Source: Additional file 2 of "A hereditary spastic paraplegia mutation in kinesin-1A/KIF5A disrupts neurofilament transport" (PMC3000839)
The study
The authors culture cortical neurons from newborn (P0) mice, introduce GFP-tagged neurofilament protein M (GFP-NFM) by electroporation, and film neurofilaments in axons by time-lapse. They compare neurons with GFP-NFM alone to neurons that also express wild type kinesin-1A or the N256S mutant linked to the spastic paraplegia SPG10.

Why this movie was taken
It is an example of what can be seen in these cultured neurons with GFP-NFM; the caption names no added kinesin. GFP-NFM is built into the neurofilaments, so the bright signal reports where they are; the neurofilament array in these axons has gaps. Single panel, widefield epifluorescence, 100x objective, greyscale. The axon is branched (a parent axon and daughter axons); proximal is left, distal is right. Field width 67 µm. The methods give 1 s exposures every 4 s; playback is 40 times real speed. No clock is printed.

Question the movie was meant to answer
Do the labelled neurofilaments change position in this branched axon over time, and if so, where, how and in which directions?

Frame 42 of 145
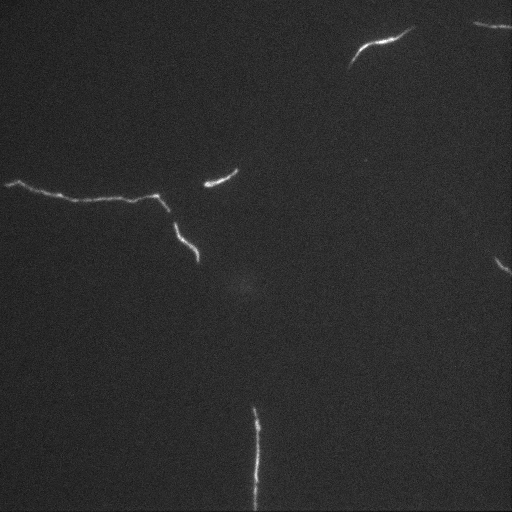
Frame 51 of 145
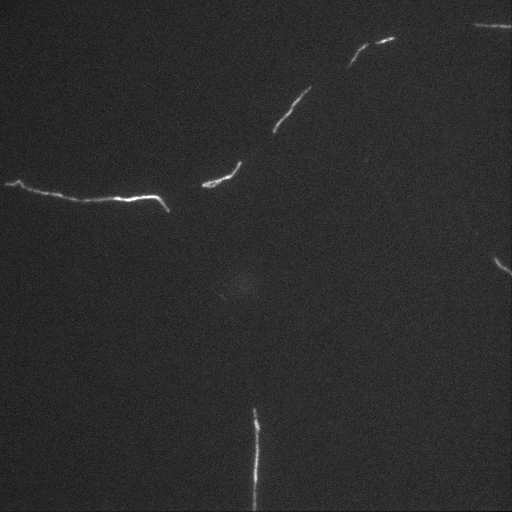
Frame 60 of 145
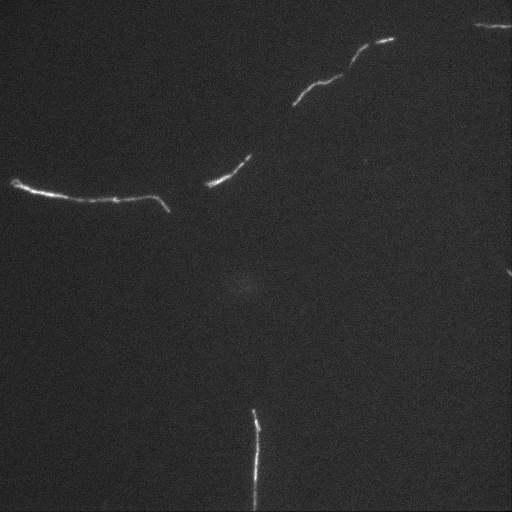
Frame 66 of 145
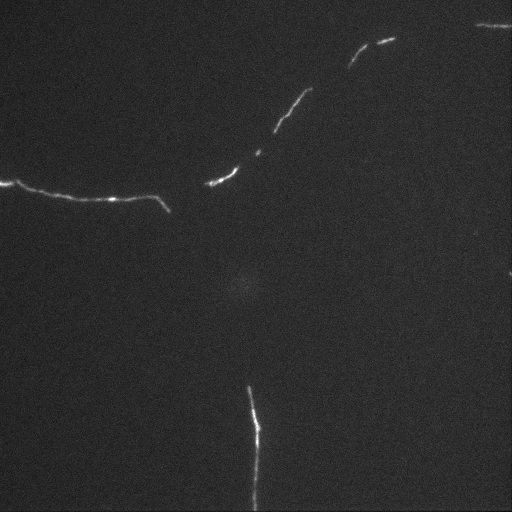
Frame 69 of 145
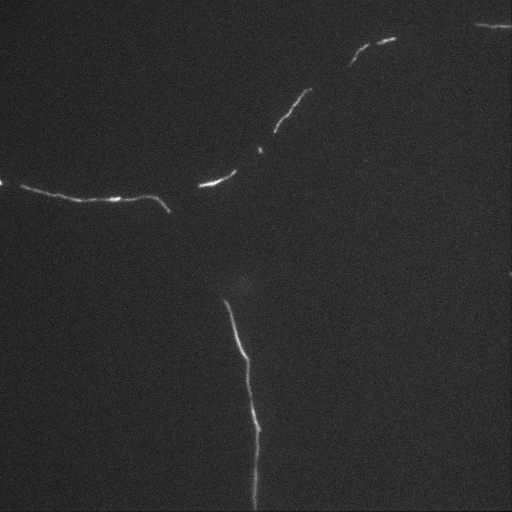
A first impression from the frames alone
A bright spot appears where a retrograde filament paused and stays after it leaves. In frames 42 and 46 this stretch of resident array carries no bright spot. The retrograde filament then pauses with its leading end there (about frames 54-58). From frame 60 a spot about 1 µm long marks the place, brightens by frames 66-69 and remains until the anterograde load covers it. It was therefore not simply a long-standing filament being unmasked. Inference: it could be a severed fragment, a short passenger filament left behind, or a fold raised in the resident array by the passing filament. Severing and end-to-end annealing of neurofilaments are known from other work in cultured neurons.

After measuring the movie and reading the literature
A parked nerve filament folds up on itself
In one event in one movie, the bright spot left after a filament sped away is best explained by the parked filament beneath it: its rear part slid about 3 µm forward against a fixed front part and appears to have folded there, so the spot is probably not a piece broken off the traveller.

What could not be done comes first: the folded layers are not resolved, the mover's mass after the event could not be isolated, total mass does not decide between fold and fragment, and the deciding test was not run in other movies. This is one event.

The spot is real. A retrograde filament parked over the parent array with its leading end at the site in frames 51-59, jumped about 13 µm proximally within one 4 s interval, and uncovered a small hooked blob at frame 60. No such spot was there in frames 43-49. Over about 30 s its excess fluorescence grew about threefold, with a dip at frame 66; it lengthened to 1.2-1.6 µm and stayed until incoming filaments covered it at frames 87-88.

The first reader offered a severed fragment, a passenger, or a fold. The deciding evidence is in the dim resident array, whose uneven brightness serves as fiduciary marks. From about frame 60 to 70, marks proximal to the spot moved distally by about 21 px (2.8 µm), the proximal end retreated by about 17 px, and marks distal to the spot did not move. The array shortened, and the spot gained about what the lost length carries: 255 units per px against a density of 283. Allowing for 8% dimming, a fold predicts 21.5k proximally and 11.5k at the spot; 22.7k and 12.1k were measured. A fragment predicts 27.0k proximally. Total signal, however, ends 4-6% high, between the two predictions, so a small added fragment is not excluded. The spot is 9-12 px long, nearer a three-layer fold than a 21 px two-filament overlap; its brightness is about three times its neighbours but only 2.5 times the site's earlier level.

The proximal part moved opposite to the mover and mostly after its jump, so direct drag is unlikely. A motor pulling one part against an anchored part is inference. Triggering by the mover rests on one coincidence; an earlier passage (frames 2-20) left no shift, and 0 of 4 other movies show a clear repeat. Elsewhere in this movie a filament end is bright in frames 101-104 and straight on moving at 105, by eye only; a short separate piece nearby at frame 98 offers an alternative.

Passages found in the source paper do not mention folding; Figure 2 shows another movie. PMC9410771 says neurofilaments often fold back on themselves and unfurl when they move, citing Taylor, Wang and Brown 2012, which I did not open. This is a measured single instance of a published behaviour, and I score it low.

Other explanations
Severed fragment or short passenger left by the mover, about 5% as the sole cause. For: place and time match the mover's leading end; total mass is 4-6% high. Against: predicts about 27.0k in the proximal array (22.7k, SD 0.5k, seen), no texture shift and no end retreat. Mover length 49-53 px before, 48-56 px after; not clearly shortened. Its mass after frame 60 could not be measured separately because it overlies the array and then leaves, so the test the first reader proposed was only half run. A small fragment plus a fold is not excluded.

Two abutting resident filaments telescoping, about 8%. It would also give a fixed distal part, a moving proximal part and the same mass gain. It predicts a spot about 21 px long at twice the intensity; seen 9-12 px at 2.5-3.3 times.

Independent filament arriving from the fork, about 1%. No such streak at frames 59-67 in the kymograph, which does show the passenger of frames 37-42; an arrival inside a 4 s gap is not strictly excluded.

Focus, drift, bleaching or file artefact, under 1%: the distal array does not move.

Direct drag by the passing filament, unlikely: the proximal part moved opposite to the mover, mostly after its jump.

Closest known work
PMC9410771 (opened, keyword passages read): states from live imaging that neurofilaments 'often fold back on themselves in complex ways, but whenever they move, they tend to unfurl into a fully extended configuration', citing Taylor 2012 and Fenn 2018b. Same: folding of neurofilaments in living axons. Left over here: one case where a fold grows within a resident filament while one part moves and the other stays; the passages read do not describe that.

PMC3415975, Taylor, Wang and Brown 2012, 'Neurofilaments are flexible polymers that often fold and unfold but they move in a fully extended configuration' (NOT opened; title and id from the reference list): direct precedent from the same two authors; it may already show this very pattern.

PMC10035772 (opened): no match for folded, unfold or anneal. Severing and annealing papers were not returned by search.

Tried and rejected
First trace followed background; redone in a check. Crops in checks missed the axon, so the S3 streak was never seen up close. The first distal-shift control used a template contaminated by the mover and gave scattered lags (0 to -4 px and -7, -17); a clean template gave 0. Single-block lags near -22 px are aliases of the periodic texture; longer windows and the end position favour +21. Corner bleaching reference gave 0.906 but traffic crosses it. Lower filament in frames 137-145 shortens and brightens but receives another filament, so it is not counted as a fold.

